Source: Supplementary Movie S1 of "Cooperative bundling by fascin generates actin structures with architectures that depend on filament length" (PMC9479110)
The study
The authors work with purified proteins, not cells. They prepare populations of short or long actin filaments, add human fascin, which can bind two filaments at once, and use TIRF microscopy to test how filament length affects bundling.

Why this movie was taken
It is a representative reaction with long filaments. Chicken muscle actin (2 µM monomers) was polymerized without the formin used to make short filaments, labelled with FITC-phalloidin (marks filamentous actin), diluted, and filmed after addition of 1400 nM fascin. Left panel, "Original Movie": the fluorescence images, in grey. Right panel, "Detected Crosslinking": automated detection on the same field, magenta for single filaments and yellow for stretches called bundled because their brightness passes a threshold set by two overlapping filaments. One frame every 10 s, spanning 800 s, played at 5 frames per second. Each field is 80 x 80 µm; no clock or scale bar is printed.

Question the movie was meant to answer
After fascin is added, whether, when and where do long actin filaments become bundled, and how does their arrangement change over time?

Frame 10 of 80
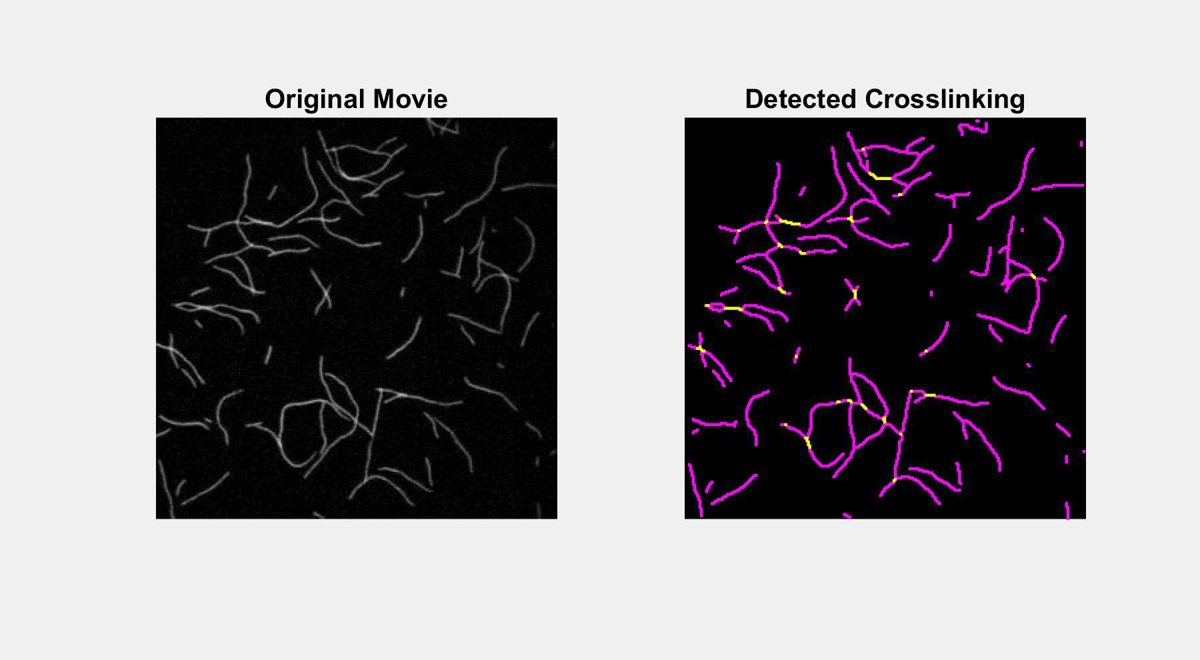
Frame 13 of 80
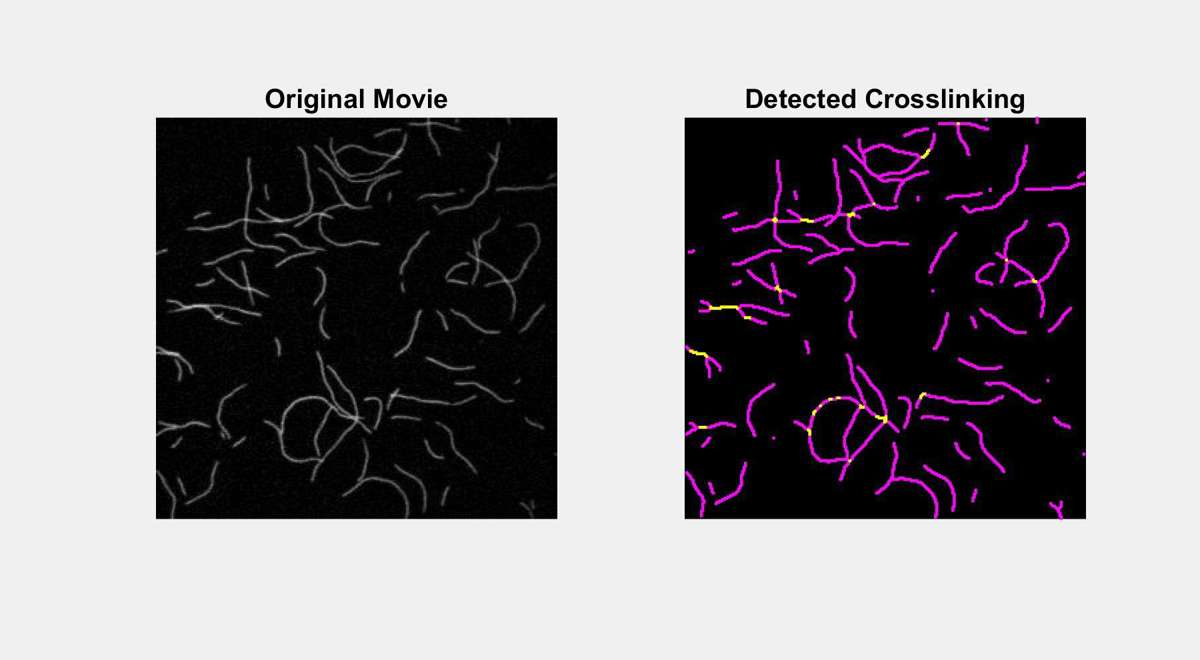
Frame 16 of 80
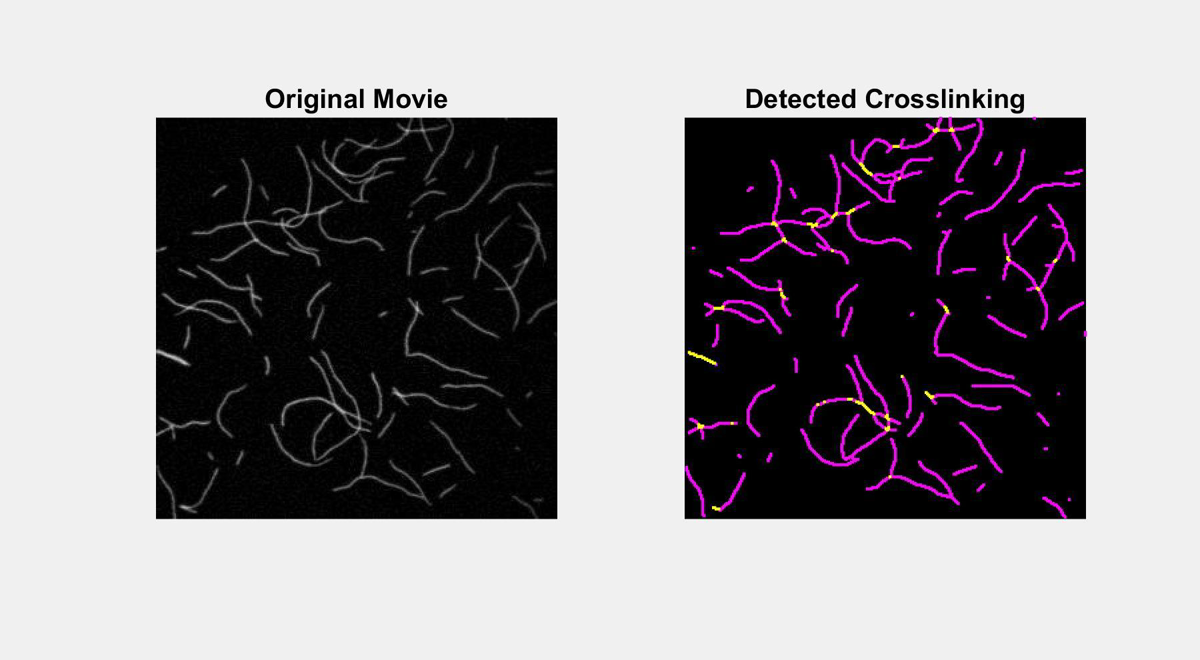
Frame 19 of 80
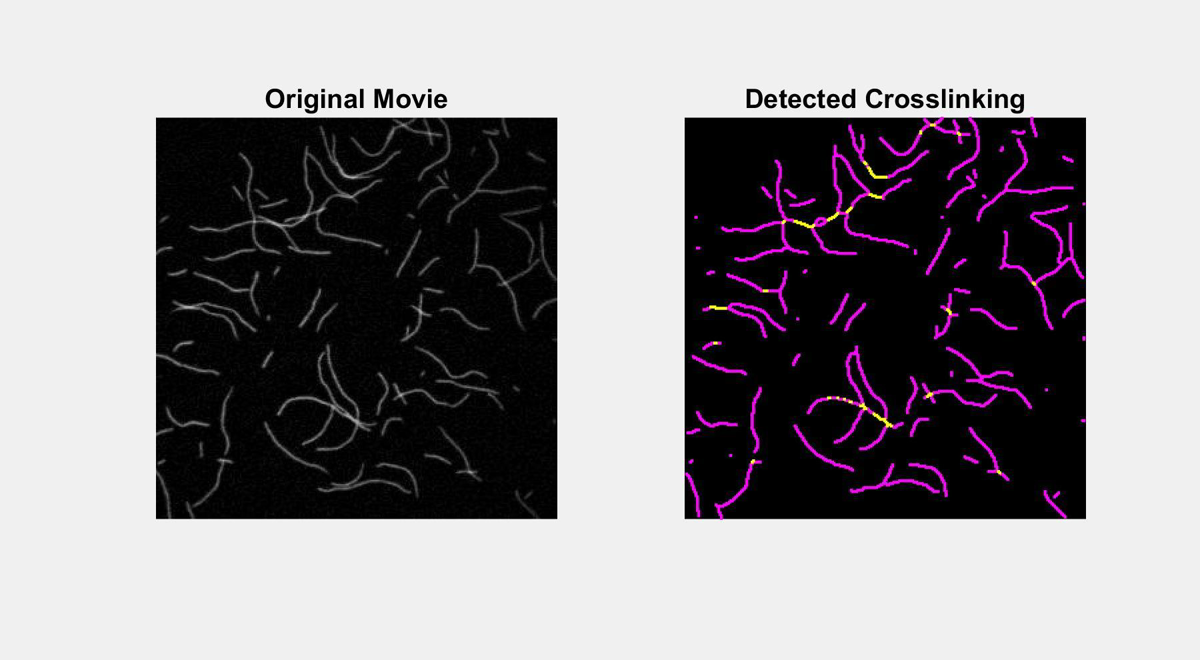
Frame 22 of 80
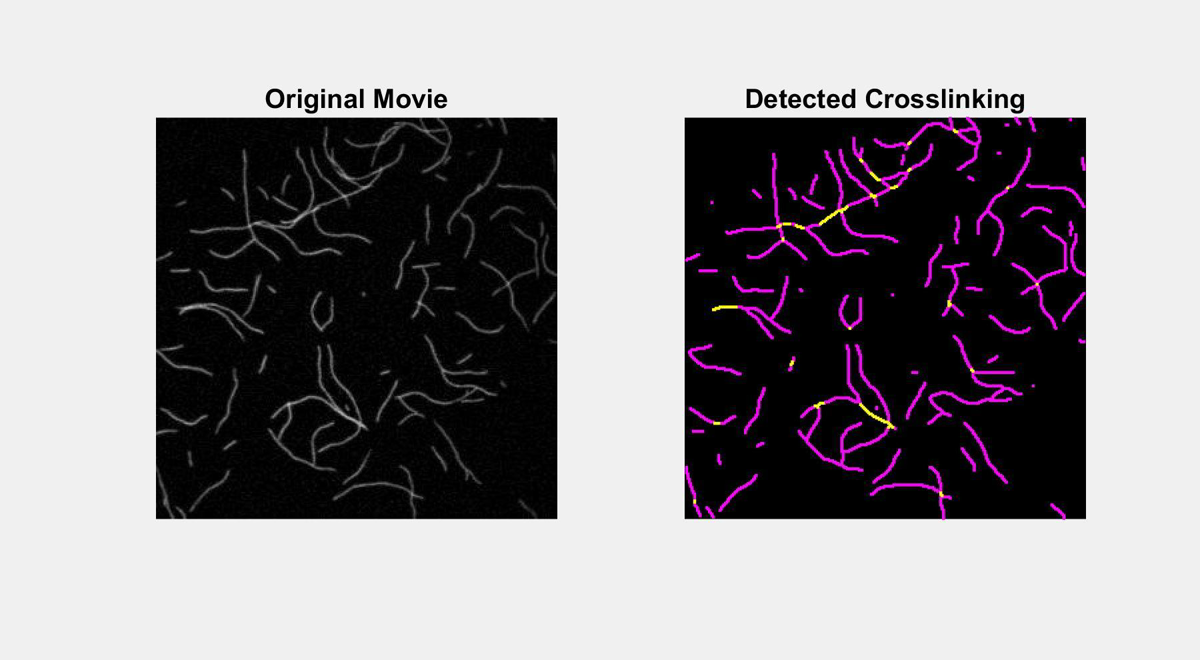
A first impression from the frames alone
One filament stays unpaired beside its first neighbour for about 200 s, then pairs over its length with a different partner. From about frame 10 to 32 two filaments run nearly side by side, a few micrometres apart, from a shared vertex. Their free tips touch at times (frames 7 and 19), so both ends are briefly held close, yet they never zip. The right-hand filament appears to be the one that becomes paired over roughly 8-10 µm in frames 50-55, after a short loose filament is caught near its base. If it is the same filament, it was competent to bundle and fascin was present, so pair identity mattered. Known: fascin favours parallel filaments. Inference: the first pair was antiparallel, though strain or low early fascin occupancy could also explain it. This internal comparison is sharper than the general polarity guess in the summary.

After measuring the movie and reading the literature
Filament pairs late because bundling starts late
An actin filament did stay single beside one neighbour and later pair with another, but the two first neighbours met only before bundling had really begun in the field, so this does not show that filaments choose their partners.

What could not be tested comes first: no filament ends are marked, fascin is not imaged, and overlap in TIRF is not proof of contact. Everything below concerns one filament and its neighbours in one movie.

The observation is largely real; the partner-choice reading is not supported. In the lower central cluster two filaments lie side by side without pairing for over 200 s, with median gaps of 2.2-4.0 µm. The right one, R, can be followed throughout. At frame 50 the base of a loose filament about 9 µm long, S, meets R; by 52 it is fully zipped, and R's brightness about doubles and stays high.

Three details change its meaning. First, L and R do not spring from one point: R crosses the V and turns away, while L leaves at the V apex. Their free arms met in 2 episodes, both over by frame 19, and in none after frame 26. Second, bundling had hardly begun: the bundled fraction is flat until a fitted 250 s, and only 6 of 32 new doublets held before frame 26, against 13 of 24 later. Third, of 3 pairs here that eventually bundled, 2 had touched and parted: L with the left-arm filament, four times, and R with S, at frames 35-37. R had also bundled with another filament along its lower arm at frames 33-36, so S was not its first partner.

Some results go the other way. Six early doublets held, so the delay is not absolute. Eleven of 24 later ones failed. With a longer size limit the contrast is 4 of 14 against 8 of 14. R's lower-arm partner zipped promptly.

My explanation, about 75%, is a field-wide delay during which encounters rarely held, then lack of contact. An antiparallel L-R pair remains possible (about 15%). A later merge of the bundles containing R and, further back, L weakly opposes it. The cause of the delay is not tested here.

The paper reports the delay (by eye about 230 s for long filaments at 1400 nM, Fig. 3C) and zippering (Fig. 2A). Its Fig. 5A shows this very field: at 500 s S touches an unpaired R, and by 900 s they are paired. It does not discuss this pair. Fascin's parallel preference is prior knowledge. What is left is that 2 of 3 pairs touched and parted before bundling, a small observation needing faster imaging and marked ends.

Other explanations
1. Antiparallel L-R pair rejected by fascin (the first reader's inference).
For: fascin's parallel preference is established (cited in the source); 2 of 2 L-R contact episodes failed; some early doublets elsewhere held.
Against: no polarity information; no free-arm contact after onset; 2 of 3 compatible pairs also failed at first. In frames 56-80 the R-S bundle and the V-arm bundle merge over about 2.5-3.5 µm into an upward acute fork, weakly against opposed polarity, but it is unresolved whether L reaches that stretch or is adjacent to R.
About 15%; not excluded.

2. Strain or tethering alone: R curves away from its crossing, L is held by the V arm.
For: geometry after frame 26.
Against: long filaments here bundle from wide angles (mean 65.5°). Probably contributes to the main account; about 8% as sole cause.

3. Wrong identity (R replaced before frame 50). Against: continuous through the frames viewed. About 1%.

4. Brightness artefact or passing overlap at 50-55. Against: lasting doubling, S disappears as a separate line, partial zipping visible. About 1%.

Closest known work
Nearest: PMC9479110 (source, opened). Same: delay to onset, zippering after onset, and this very field in Fig. 5A. Differs: population measurements only. Left as new: the history of 3 pairs at this cluster, 2 of which touched and parted before committing.

PMC12086090 (opened by keyword): cryo-EM of fascin bundles, treated as uniform-polarity, with fascin bridging two parallel filaments. Differs: no encounter dynamics.

PMC10046292 (review, opened by keyword): suggests fascin stabilises uniform-polarity subsets. Differs: no real-time pairing in the passages read.

Not read: Courson & Rock 2010 (the id tried, PMC2934653, is not in the open collection), Breitsprecher 2011 (not found), Winkelman 2016 (PMC5119644, not available). These could already contain pair-level encounters.

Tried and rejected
- Identity switching of R: rejected after viewing nearly all frames.
- Brightness artefact and bleaching: rejected.
- Automated L-R gaps at frames 35-36 (0.8-1.0 µm): a passing fragment, not L.
- 'Nothing holds before onset' as an absolute statement: rejected by the field count, 6 of 32 held.
- 'Competent pairs always fail first': rejected, 2 of 3 only; R-B zipped promptly.
- The late merge of the two bundles as proof that L and R are parallel: the merged line falls to about 650-780, so it is unclear which filaments extend there.
- Movie S2 could not test flanking pairs.
- The searches found no open paper marking polarity in fascin pair encounters; limited search, not proof of absence.

